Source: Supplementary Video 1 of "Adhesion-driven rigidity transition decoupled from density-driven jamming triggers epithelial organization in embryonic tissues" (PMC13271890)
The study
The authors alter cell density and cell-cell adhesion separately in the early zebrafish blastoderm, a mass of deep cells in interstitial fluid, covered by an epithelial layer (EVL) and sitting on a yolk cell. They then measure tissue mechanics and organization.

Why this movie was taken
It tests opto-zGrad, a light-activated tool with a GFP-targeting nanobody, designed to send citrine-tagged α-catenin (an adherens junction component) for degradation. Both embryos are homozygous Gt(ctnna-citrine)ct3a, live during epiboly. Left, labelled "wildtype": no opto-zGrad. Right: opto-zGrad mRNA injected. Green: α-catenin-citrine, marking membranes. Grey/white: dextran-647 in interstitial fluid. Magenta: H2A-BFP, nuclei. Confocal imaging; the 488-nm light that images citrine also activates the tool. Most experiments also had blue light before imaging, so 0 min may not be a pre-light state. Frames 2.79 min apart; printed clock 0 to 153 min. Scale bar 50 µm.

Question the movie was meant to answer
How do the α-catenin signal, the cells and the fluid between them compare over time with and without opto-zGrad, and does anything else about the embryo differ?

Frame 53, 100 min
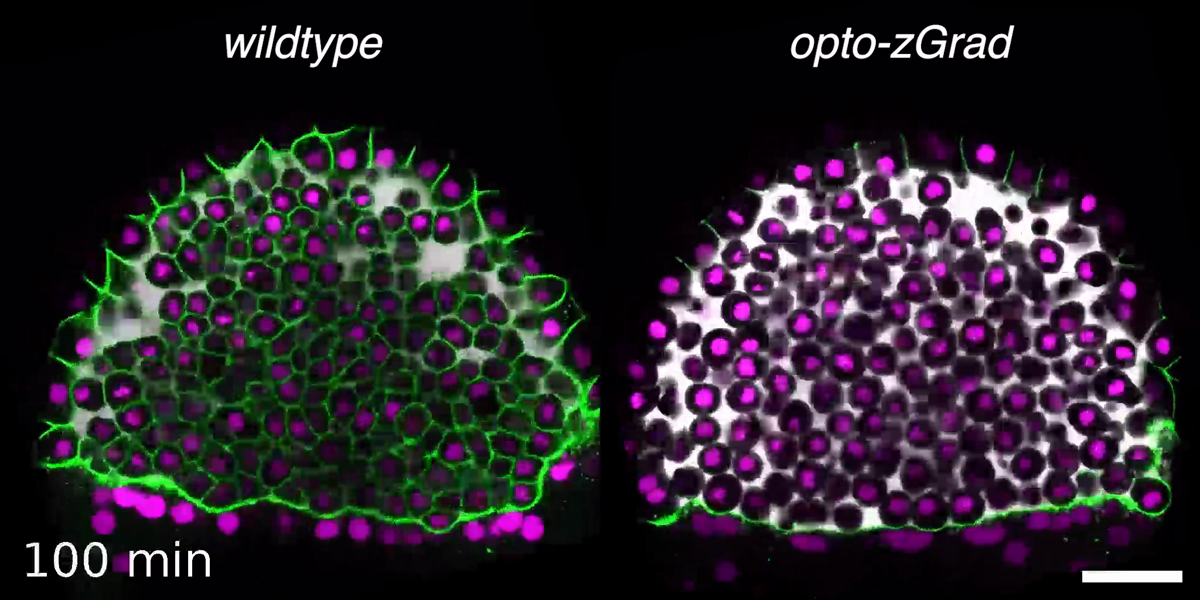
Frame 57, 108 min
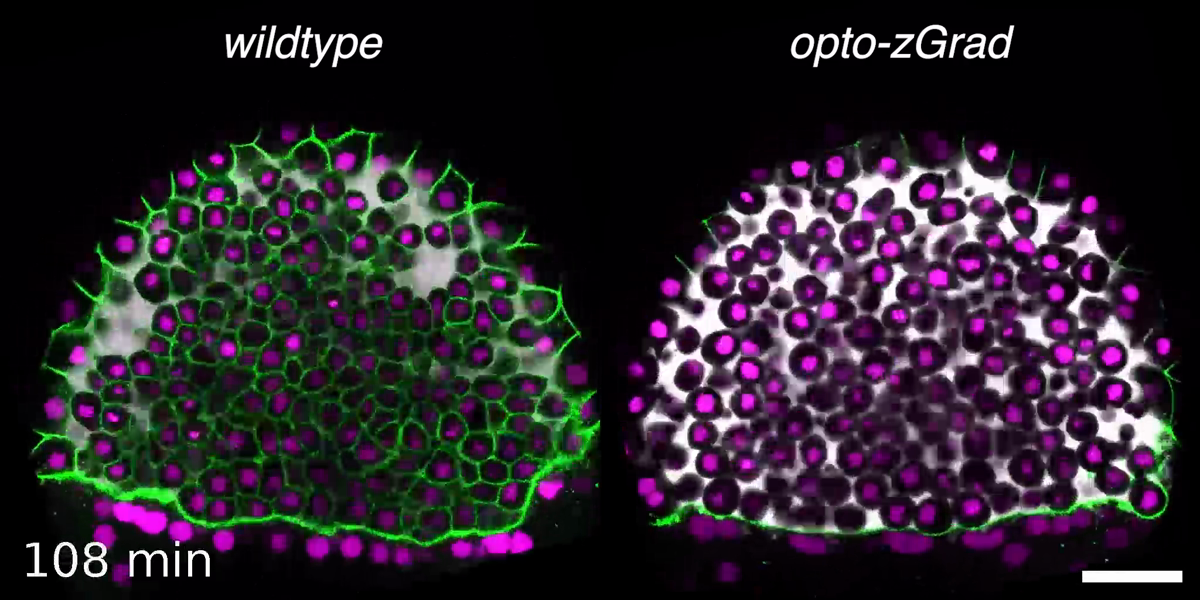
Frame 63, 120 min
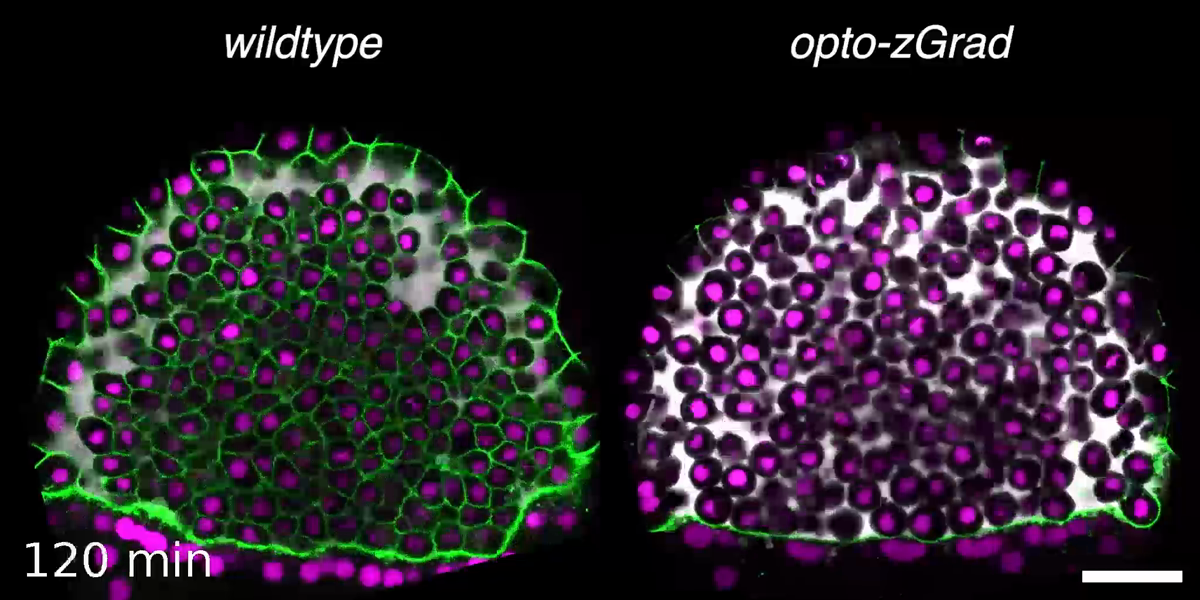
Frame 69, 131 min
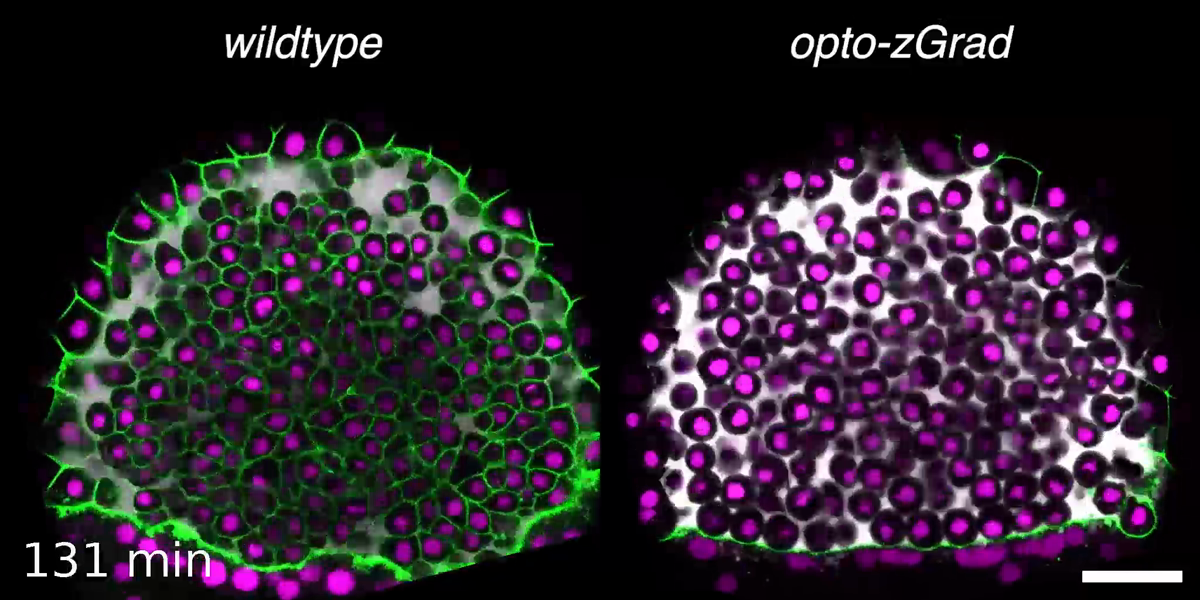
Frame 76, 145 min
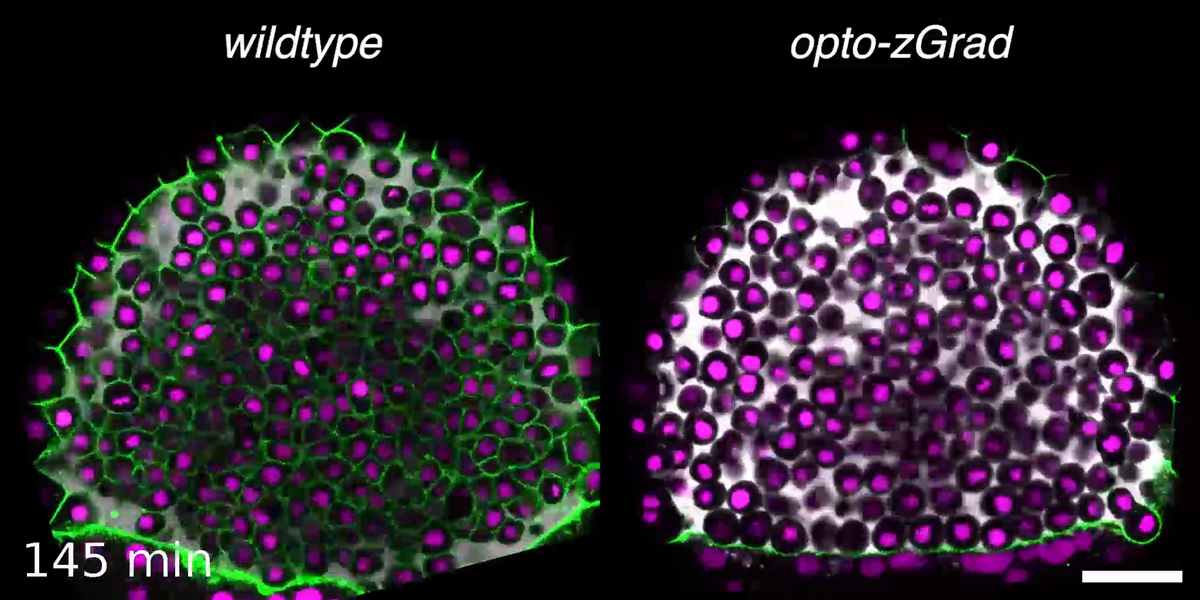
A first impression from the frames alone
Depleted deep cells keep the same neighbours for about 50 minutes despite lacking visible junctional α-catenin. A large deep cell and two closely apposed nuclei beside it hold nearly the same arrangement in every displayed frame from 100 to 153 min, and several cells around them can also be followed with little displacement. The notes stress rounded cells shifting past one another, but this patch looks caged. Round cells separated by fluid would be expected to exchange neighbours easily. Persistence would mean that crowding, residual cadherin contact, unseen contacts above or below the plane, or weak driving forces limit rearrangement. This bears directly on whether density and adhesion act separately on tissue mechanics.

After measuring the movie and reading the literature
Poorly attached fish-embryo cells keep their neighbours
In one zebrafish embryo whose deep cells had lost visible α-catenin, three cells on one side stayed together for 53 minutes, as did 16 of the 20 neighbour pairs on that side that could be followed; why they did so was not tested.

First, what could not be tested: the cause. There is one opto-zGrad embryo in one plane, no other movie could serve as repeat or control, and neither division, force nor contact strength was measured.

The observation itself is real. With 24 repeated frames removed, the large cell and its two neighbours are unbroken tracks to the end and stay 11-21 µm apart for 53 min. They are three separate cells. The trio drifts downward and turns by 20-35°, so it is a loose unit, not a pinned one. On this flank 16 of 20 pairs with both cells tracked stayed neighbours, but 27 of the 47 starting pairs could not be followed.

A method without tracking agrees at longer times: nuclear patch correlation here is 0.67 at 22 min, against 0.38-0.59 in every other zone and period of both embryos, and patches around the trio rank first to third of 69. At 11 min or less it does not stand out. Nor does this test support the opposite flank, where tracking gave 9 of 10. Wildtype's left flank earlier kept 18 of 24 and 22 of 29 pairs over 39 min, so keeping neighbours is not itself peculiar to the opto embryo.

Why do they stay? Crowding alone fits poorly: the patch is no denser than before (0.72-0.79), and the denser core kept 19 of 30 pairs over 39 min against 62 of 71 here. I lean towards weak driving, because opto neighbour motion over 11 min falls from 21-26 to 10 µm² while the yolk interface stays flat and nuclear counts level off. Several measurements weaken this. Over 5.6 min opto cells still move more than wildtype to the end; over 11 min late they are equal; over 22 min the fall is not monotonic. Citrine across the flank zones and core fell during the same period, so α-catenin loss may itself lie behind the slowdown. Residual attachment remains possible: upper and lower hold a steady 12 µm, and the paper's curve shows citrine falling only to about half.

The paper measures contact fluctuations over 10 min, and I found no tracking or neighbour exchange in what I read; Extended Data Fig. 5 and several other figures stayed unopened. There is no contradiction. That low speed goes with poor intercalation is known (PMC3744077), and the most relevant α-catenin paper was unavailable. Three-dimensional tracking in several embryos would settle it.

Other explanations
1. Residual cadherin or α-catenin attachment (about 25%). For: upper-lower distance is very steady (SD 0.7 µm) and the paper's own plot has citrine at about half after 90 min. Against: no green seen at these contacts, but the display is thresholded.
2. Support from the EVL or yolk edge, or contacts above and below (about 20%). For: tracked pairs persist more in both flanks than in core or top. Against: image correlation does not show it in the opposite flank (0.47). One plane cannot separate it.
3. Crowding alone (about 10%). For: cells touch. Against: clear gaps; patch density unchanged; the denser core (about 0.9) kept 19 of 30 pairs over 39 min against 62 of 71 here. The 53-min core figure, 4 of 8, is too small to decide.
4. Artefact or selection (about 5%). Repeats were removed and image correlation agrees from 22 min on. Selection is real: this is among the most persistent patches, chosen by eye.

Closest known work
Nearest opened: PMC3744077 (passages): 3D tracks from sphere to 50% epiboly; slower cells in MZspg mutants with severe epiboly delay; cites severe epiboly delay on E-cadherin loss. Same stage and the link between speed and intercalation; different perturbation.
PMC8055543 (passages): blastoderm connectivity transition, division linked to contact loss and fluidity. Same tissue; no long-term neighbour retention after α-catenin loss in the passages read.
What is left as new: only a single-embryo example of neighbour retention for about an hour after visible α-catenin loss.
PMC3252354 (αE-catenin in epiboly): could not be opened, so prior coverage is not excluded.
PMC12633790 and PMC10945604: search-result abstracts only; tissue solidification from falling speed plus adhesion, and simulated density-based glassy dynamics.

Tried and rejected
Pair born by division just before frame 53: both nuclei are seen separately earlier, one dim. Repeat frames: removed. Linking artefact: image correlation agrees for this flank from 22 min. Triad comparison with earlier windows or wildtype: withdrawn, since 0, 0 and 1 triads were fully tracked late or early enough to count. Firm opto-wildtype difference: rejected, because wildtype tracks are lost more often late and short-lag motion is not lower in opto. Video 4 as a control: tracker fails there. Mitosis counts: not resolvable at this display.

